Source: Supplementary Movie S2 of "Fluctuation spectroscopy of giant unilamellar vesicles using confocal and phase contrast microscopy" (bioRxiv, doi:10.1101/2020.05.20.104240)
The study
The authors make cell-free giant vesicles from the lipid DOPC by electroformation, film the same vesicle by confocal and by phase contrast microscopy, and analyse the thermal movements of its outline to estimate how stiff the membrane is to bending. They ask how the imaging method and its settings affect that estimate.

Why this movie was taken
It is the confocal recording of the example vesicle; Movie S1 is the phase contrast recording of the same one. Red is the fluorescent lipid TR-DHPE (0.2 mol%, the rest DOPC), which marks the membrane. The vesicle holds 20 mM sucrose and sits in 22 mM glucose. Single panel, an optical section at the equator; 40x/0.6 NA air objective, pinhole 1 Airy unit, with correction for dye polarization. Vesicle radius 29.6 µm; no scale bar or clock in the frames shown. The methods give 3.83 frames per second for confocal recordings; playback speed is not stated for this movie.

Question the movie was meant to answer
How does the vesicle's equatorial outline behave over time when imaged by confocal microscopy?

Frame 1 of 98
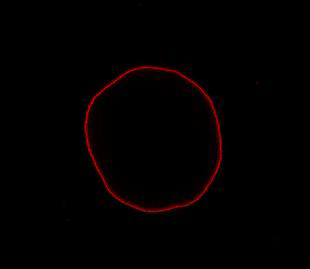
The system is a single closed sheet of DOPC, a fluid lipid bilayer about 4 nm thick, with no proteins, cytoskeleton or energy supply. TR-DHPE marks the membrane, so the ring is where the optical section cuts the vesicle at its equator. Bumping water molecules continually push the bilayer in and out, while its bending stiffness and any tension pull it back toward smooth curvature. Softer membranes undulate more, so the spread of outline shapes over many frames can give the bending rigidity. The outside solution is slightly more concentrated (22 mM glucose against 20 mM sucrose), which should draw some water out and leave spare membrane area for these undulations.

The vesicle now looks slack: its outline is a slightly elongated, uneven oval, with nearly straight stretches between more curved shoulders and a shallow flattening near one end. A tense vesicle would be pulled close to a circle. The label follows one thin, continuous line with no obvious domains, buds or enclosed vesicles, as expected for a uniform fluid membrane. One frame cannot show whether these bends are passing undulations or a lasting shape. Because the confocal scans point by point, different parts of the outline are also captured at slightly different moments.

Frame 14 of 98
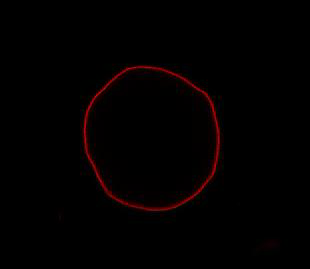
The bilayer is undulating thermally: its local bends come and go while the closed vesicle keeps nearly the same overall size. This answers part of the question left open by the first note: the shallow flattening near one end was a passing bend, as that stretch is now smoothly convex. A slight dent on the neighbouring flank also appeared and smoothed out, and that flank now carries two sharper shoulders, one at each end. With no motor or energy supply, water collisions are the likely driver, with bending stiffness and tension restoring the curve.

The mild overall elongation and the straighter stretch on the opposite flank have mostly persisted. Long undulations move more water and meet weaker restoring forces, so they should relax more slowly than short ones. If every recorded frame is shown, this interval is only about 3.4 s, probably too short to average out the slowest shapes. The TR-DHPE line stays unbroken, giving no sign of rupture or budding in this section.

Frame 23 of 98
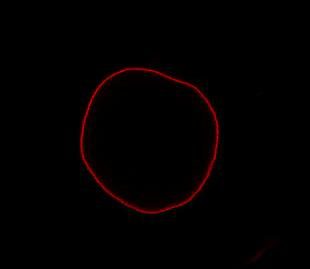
The bilayer keeps exchanging one set of bends for another, with no steady drift toward a rounder or more deformed shape. One upper flank was almost straight, dipped slightly, bulged outward, and has now dipped again into a shallow dent between two rounded shoulders. The neighbouring flank flattened and rounded more than once, and is now smoothly convex. These reversals suit random thermal forcing better than a fixed defect or a steady shape change.

Several bends change within one or two frames, roughly 0.25–0.5 s if every recorded frame is shown, whereas the mild overall elongation largely remains. This supports the earlier expectation that short undulations relax faster than long ones. The repeated dip may be a short bend riding on a slower flattening of that flank, or chance. The dent need not mean lost volume: water is nearly incompressible, so membrane elsewhere, including outside this section, probably moves outward to compensate.

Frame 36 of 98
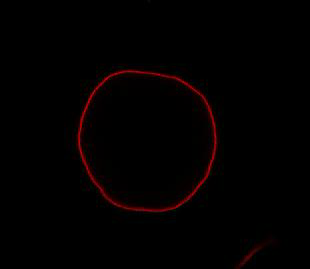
The bilayer's slower bends are now relaxing as well. The side opposite the recurring dent, which has carried a nearly straight stretch for most of the time so far, though not always in quite the same place, stayed flat through about the first half of this interval. It then swelled into a rounded shoulder, while the adjoining end became broad and flat. The section is now less elongated, about 5% against 7% at the start of the interval. If every recorded frame is shown, that flat side lasted several seconds, fitting the earlier expectation that long undulations decay slowly.

Faster bends ride on top. The flank next to the opposite side caved in sharply right after the last note, leaving a corner at its lower edge, and both were gone within about half a second, so deep dents are not confined to one flank. A tiny kink now sits on the new shoulder; line-by-line scanning of a moving membrane may exaggerate it. The repeatedly dented flank rounded, dipped shallowly again and is now nearly straight.

Rising tension could also round the section, but the continuing short bends argue against a strong increase. Redistribution of membrane among modes, including out of section, is likelier.

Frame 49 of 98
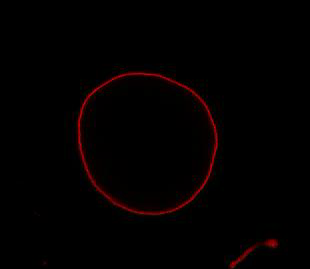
The bilayer's slow shape change has partly reversed, so the rounder outline in the last note was a passing state and not a lasting rise in tension. The elongation first shrank a little further, to about 4%, then grew back to about 7%. The side opposite the recurring dent lost its new shoulder and is now long and gently curved.

The dented flank dipped, rounded out, dipped again between two shoulders, then smoothed to a shallow flattening. The far side dented too: two small hollows formed there at almost the same time, about a second into the interval, and others followed on its lower part before it smoothed. A sharp corner beside the recurring dent was gone about half a second later if every recorded frame is shown. Quick bends thus still ride on slower ones, and they arise on both sides of the vesicle. A soft haze just inside the opposite flank suggests the membrane slopes there, probably because undulations also tilt it out of the section.

A separate TR-DHPE-labelled strand brightened and revealed a bulbous end. It is probably a lipid tubule or stack of bilayers moving into the focal plane, and it shows no connection to the vesicle.

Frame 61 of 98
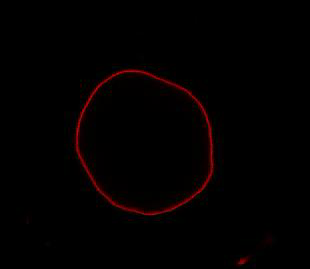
The bilayer is still reshuffling its bends, and several medium-length undulations now coincide, giving the section a faceted look. The recurrently dented flank straightened, rounded out fully for about half a second or more (if every recorded frame is shown), then flattened and dipped again. That full rounding argues against a fixed defect, although a weak, lasting preference for flatness there cannot be excluded. The opposite flank also straightened and turned slightly concave in the last second, narrowing the section between them. The elongation has grown from about 7% to 11%, as a slow mode regaining amplitude would do.

Faster bends came and went elsewhere. A sharp dent on the far side, seen right after the last note, was gone in the next frame. The shoulder of the recurring dent sharpened to a corner and softened again within about half a second, while a corner farther along that side appeared, disappeared and is now returning. Such short bends still give no sign of tension building up.

The separate strand has mostly faded while the vesicle's TR-DHPE line has not, so it probably drifted or tilted out of focus rather than bleached.

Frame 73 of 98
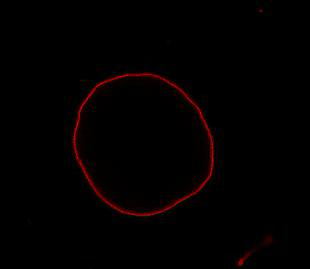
The bilayer has lost its recurring dent and formed a similar one on the lower flank of the same side, as expected if thermal forcing acts all around the vesicle. The old dented flank straightened, became nearly convex, dipped slightly again, then rounded. It is now convex apart from small facets. Meanwhile, the lower flank dipped shallowly, rounded out, straightened and is now slightly concave again. A few seconds of rounding rules out a rigid defect at the old site, but not a weak preference for flatness that random bends can override.

Between these two flanks, the membrane swelled from a straight stretch into a rounded bulge, sharpened to a blunt point, then flattened again, all within about 3 s if every recorded frame is shown. Medium-length bends thus keep growing and decaying, while the slower mild elongation persists along roughly the same axis. Short facets on the far shoulder still suggest low tension.

The separate strand is visible again along its length, which supports focus drift or tilt rather than bleaching.

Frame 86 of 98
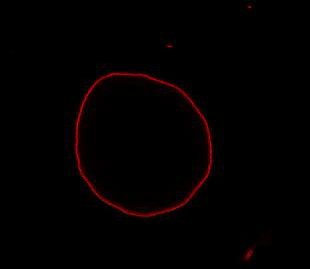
The bilayer has brought the dent back to its original flank. That flank was smoothly convex, flattened, sank into a shallow dent between two shoulders, and is now shallower again, with the deepening taking about 1.3 s if every recorded frame is shown. Random forcing could still produce this repeat; only the outline averaged over many frames could reveal a lasting bias.

Before that, the opposite flank formed an even deeper, narrow dent about 1.3 s into the interval; it became shallow by the next frame and had filled within about half a second. The lower dent on the original side disappeared within about half a second, rounded out, and has become nearly straight. Brief dips also formed and healed on the side between these two flanks and on the far side. Dents thus arise around the outline, while the slower elongation keeps roughly its axis. Short bends remain, giving no sign that water loss or gain has changed tension appreciably.

The separate strand has shrunk to a compact spot, probably by tilting in the focal plane.

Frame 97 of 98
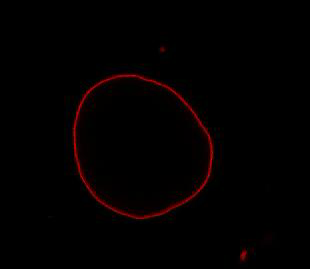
The bilayer is still undulating around a mildly elongated shape, and the section has kept its size: its mean radius has changed by well under 1% since the start. The recurring dent has broken into shorter bends: a sharp corner on that flank smoothed within one frame (about 0.26 s if every recorded frame is shown), another formed nearer the end of the vesicle, and the flank then became almost smooth. It now has a small dip, a low shoulder and a long, nearly straight stretch ending at a blunt corner. The lower flank on the same side rounded and is slightly concave again.

The elongation is not fixed: from about 10% at the start it fell to about 4-5% near 10 s and is now about 12%, its long axis having turned by roughly 20°. This slowest shape stays correlated for 2 s or more, so about 25 s samples it only a few times. Bends with nine or more waves around the outline lose nearly all memory within one frame, too fast to follow at this rate, and line-by-line scanning may distort them. A bending-rigidity estimate would therefore be most reliable for intermediate modes; another study of giant vesicles fits modes 6-20 (PMC8456183). The mild osmotic difference shows no ongoing effect, so water exchange had probably equilibrated beforehand.

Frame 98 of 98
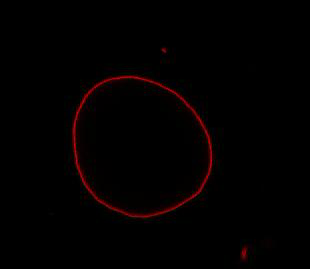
The bilayer smooths most of its recently bent flank in a single step, about 0.26 s if every recorded frame is shown. The small dip and low shoulder have merged into one convex curve, the straight stretch beyond them has rounded, and the blunt corner at its end has softened. For a membrane of typical DOPC stiffness in water, bends roughly 10 µm across should relax in a few tenths of a second, so this speed fits bending elasticity working against the drag of water, though random forcing also contributes.

The same step creates a bend elsewhere: the lower flank has gone from slightly concave to nearly straight, with a new corner where it meets the side. The membrane is therefore not simply tightening. The mild elongation keeps its axis, as expected for a slow mode. The outline thus ends as it began, closed, unbroken and fluctuating; its spread over many frames, not this final shape, carries the stiffness information.

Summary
The vesicle is a closed, fluid DOPC bilayer without proteins or an energy supply. Thermal collisions of water push it in and out, while bending elasticity and tension restore it against the drag of water. If every recorded frame is shown, the movie lasts about 25 s.

It began as a slack, uneven oval, about 10% longer than wide. By 3.4 s (frame 14) its first flattening had gone, and by 5.7 s (frame 23) the upper flank on one side was clearly dented. That dent filled and returned several times. The opposite flank stayed nearly straight for several seconds and bulged by about 9 s (frame 36), then lost the bulge by 12.5 s. Short-lived dents also formed elsewhere throughout, for example at about 6, 10, 13 and 20 s (frames 24, 39, 50 and 78), and in the last step (frames 97–98) several bends smoothed within about 0.26 s.

The elongation changed slowly: it fell to about 4–5% near 10 s and grew back to about 12% by the end. Bends with nine or more waves around the outline lost nearly all memory within one frame, whereas the elongation stayed correlated for 2 s or more. The TR-DHPE line stayed unbroken and equally bright, and the mean radius of the section changed by well under 1%.

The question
By confocal microscopy, the equatorial outline stays closed and continuous while fluctuating, by about 0.6 µm root mean square, around a mildly elongated shape. The movie answers this clearly in qualitative terms. Frames 23 and 61 show the dent and a faceted outline, frame 86 the dent's shallow return, and frame 98 a smoothly convex flank in the same place.

The quantitative part is answered only partly. The amplitude of each mode falls from about 0.5 µm for the elongation to below 0.1 µm for nine waves, but turning this into a bending rigidity needs a fit and more independent shapes. About 25 s samples slow modes only a few times, and the frame rate misses the fastest bends. Without a comparison with Movie S1, this recording cannot show how the imaging method changes the estimate.

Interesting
The same flank dents repeatedly (frames 23, 61, 86), but it is not unique: part of the opposite flank was concave in about as many frames, nearly half. Averaged over the movie, both stretches are about a third flatter than a circle, and the first is flatter in every third of it. Elongation explains part of this on the opposite flank but hardly any on the first. The cause could be slow modes that had too little time to average out, or a weak local bias in membrane shape; 25 s cannot decide. Test: average outlines over several minutes, following any drift or rotation, and look for a deviation that remains.

The vesicle drifts by roughly 7 µm. The bulbous end of the separate strand moves in nearly the same direction and by a similar amount over the part where both can be followed, so the cause is probably flow of the solution or movement of the sample. The long axis turns by about 20°. That could be whole-vesicle rotation or changing phase of the elongation mode. Test: track a sparse membrane-bound bead and fit the mode phases.

A separate labelled strand brightens, fades, reappears and shortens to a spot while the vesicle stays bright. It is probably a lipid tubule or bilayer stack tilting through focus; I am moderately sure about the focus effect, less about its structure. Small labelled specks near the vesicle (frames 86 and 98) may be similar lipid debris. Test: rapid z-stacks and super-resolution imaging.

